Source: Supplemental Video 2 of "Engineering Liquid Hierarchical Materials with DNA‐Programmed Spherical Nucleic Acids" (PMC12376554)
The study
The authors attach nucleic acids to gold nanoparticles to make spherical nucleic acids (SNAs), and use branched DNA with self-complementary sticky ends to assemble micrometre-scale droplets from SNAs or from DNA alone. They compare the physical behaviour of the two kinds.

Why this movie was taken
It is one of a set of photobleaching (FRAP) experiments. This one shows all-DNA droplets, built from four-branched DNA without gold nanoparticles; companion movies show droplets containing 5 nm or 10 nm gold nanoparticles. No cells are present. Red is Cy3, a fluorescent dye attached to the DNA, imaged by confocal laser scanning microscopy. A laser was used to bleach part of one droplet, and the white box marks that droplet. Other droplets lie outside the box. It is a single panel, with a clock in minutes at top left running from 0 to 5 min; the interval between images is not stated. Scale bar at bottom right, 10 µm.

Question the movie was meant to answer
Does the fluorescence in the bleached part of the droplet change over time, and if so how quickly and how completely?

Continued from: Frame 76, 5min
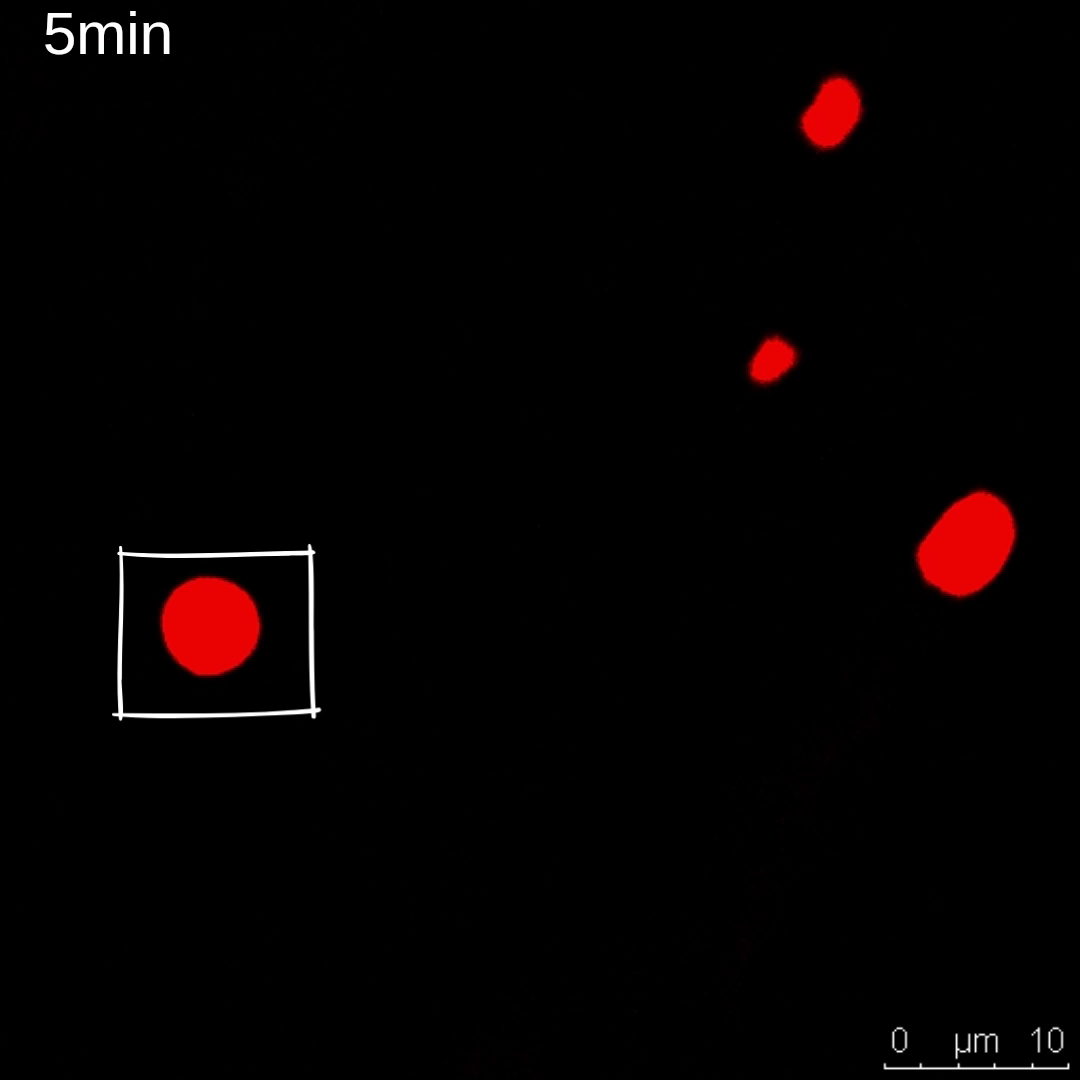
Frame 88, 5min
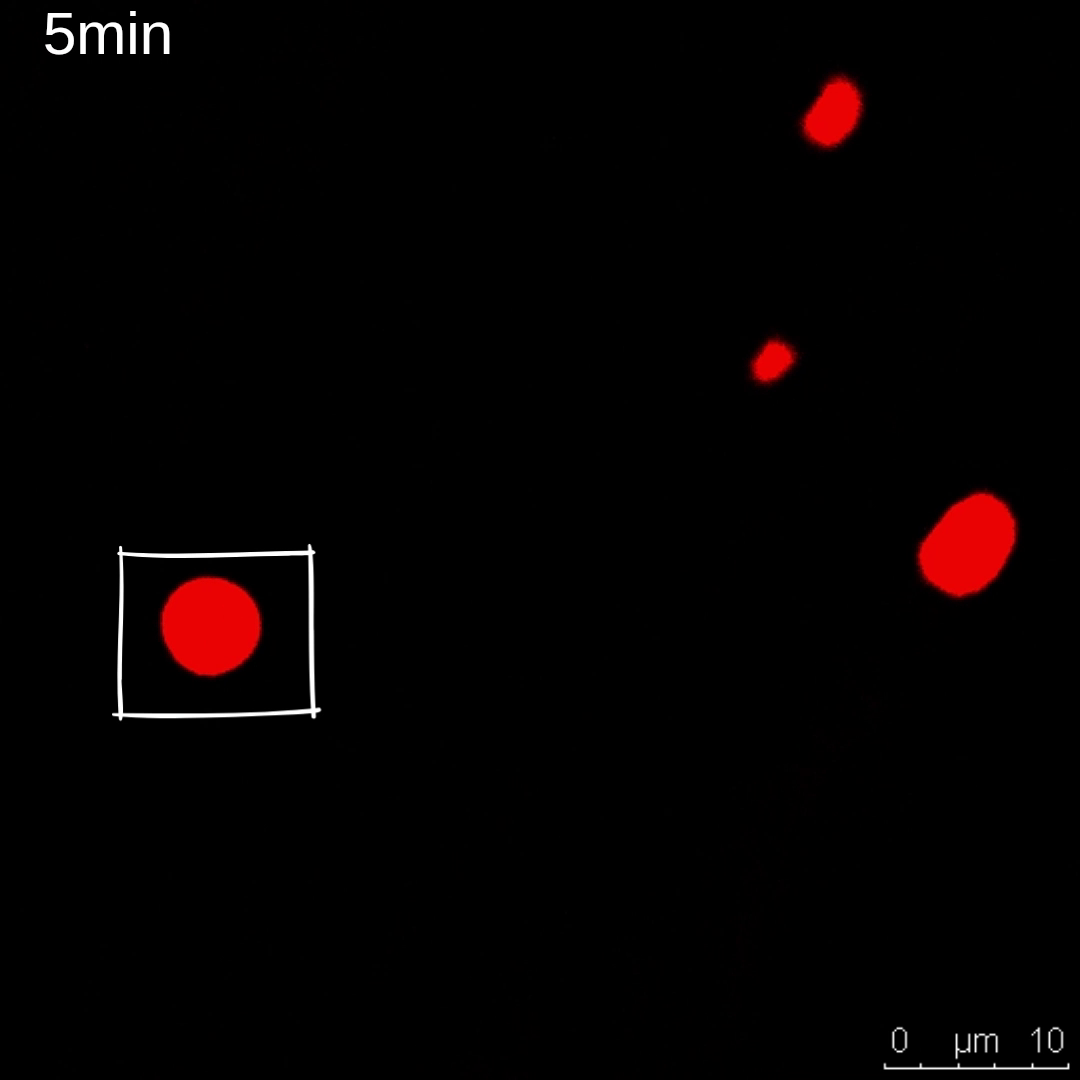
The bleached droplet did not visibly change while the clock still reads 5 min. Its network stays filled where it was bleached, and no deficit has reappeared. The smallest neighbour's section drops by about a fifth since the previous image, its largest single step, and the upper neighbour's by about 8%. Their edges blur at the same time and all the droplets shift slightly together, so a focus or position change is more likely than DNA loss.

The neighbours' elongation remains informative. They have become longer relative to their width since 0 min, when a free liquid should round up. In another DNA nanostar liquid, surface tension is very low, about 4 micronewtons per metre [PMC10275875]. Combined with a viscosity guessed from the rough diffusion estimate, that should still round a free droplet this small in seconds to about a minute. Something therefore probably resists rounding, such as adhesion to the glass or a stiffer network than in the bleached droplet, unless a changing focal plane distorts the outlines. Bleaching a neighbour would help separate the first two, since a pinned liquid should recover and a gel should not.

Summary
The droplet is a network of four-armed DNA junctions held together by many short sticky-end bonds. Those bonds probably open and re-pair continually, so junctions can change partners while the droplet stays whole. At 0 min the laser has destroyed Cy3 in an off-centre disc about 2.5–3 µm wide. In the first 1 min image, labelled DNA has moved in and the gap has shrunk from its edges to about 1.5 by 2 µm; in the next, which appears late in the 1 min reading and is still displayed as the clock turns to 2 min, only speckles remain at its centre. Partway through the 2 min reading they are gone, and no deficit reappears through 5 min. The bleached droplet stays round and loses only a few per cent of its width, so junctions moved without visible loss of the network.

The unbleached neighbours change steadily. All three become more elongated throughout the movie, and their sections shrink overall: by about 40% in the smallest, a fifth in the upper one and 6% in the largest.

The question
Yes, the bleached part recovers. It is mostly filled before 2 min and shows no visible gap by roughly two and a half minutes, with no further change after that. The two images first shown under the 1 min reading show the outside-in filling most clearly. A diffusion coefficient near 0.005 µm²/s fits if the movie's clock is true elapsed time, but only roughly.

The movie answers clearly that a large share of junctions are mobile. It answers speed and completeness only partly. The recording holds just eight separate images, about 0.8 min apart by the clock, there is no intensity curve, and the display saturates, perhaps at only about half of the original signal. A hidden gradient and a sizeable immobile fraction could remain. In the companion movie with 5 nm gold particles, a narrower bleached spot fades over about 13 minutes, so all-DNA droplets appear to exchange faster. If that movie uses the same dye, its slow recovery also argues against rapid Cy3 reactivation in place.

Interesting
1. The neighbours elongate along a similar axis while the bleached droplet stays round. Flow or adhesion could be stretching them, but focus drift with off-axis optical distortion is at least as likely. Confidence in the change is high, in a physical cause low. Z-stacks with rigid fluorescent beads in the same field would separate these.

2. The smallest neighbour shrinks most. It could be losing DNA to solution or to larger droplets (Ostwald ripening), yet no other droplet grows overall. The smallest droplets lose most section and their edges blur, as expected if the focal plane drifts away from the middle of droplets resting on glass; dimming from imaging could add to it. Confidence in DNA loss is low. Unsaturated z-stacks could measure volume and total Cy3, with a low-exposure control.

3. The last dark speckles stay at the bleach centre, although the reservoir lies mainly to one side. Slow diffusion alone can explain this: near 0.005 µm²/s a simple model of a bounded droplet keeps the dimmest point there until about this time, whereas exchange several times faster would push it toward the thin rim. Entry from above and below is possible but not needed. Confidence is moderate. Imaging the bleached volume in three dimensions without saturation would test it.

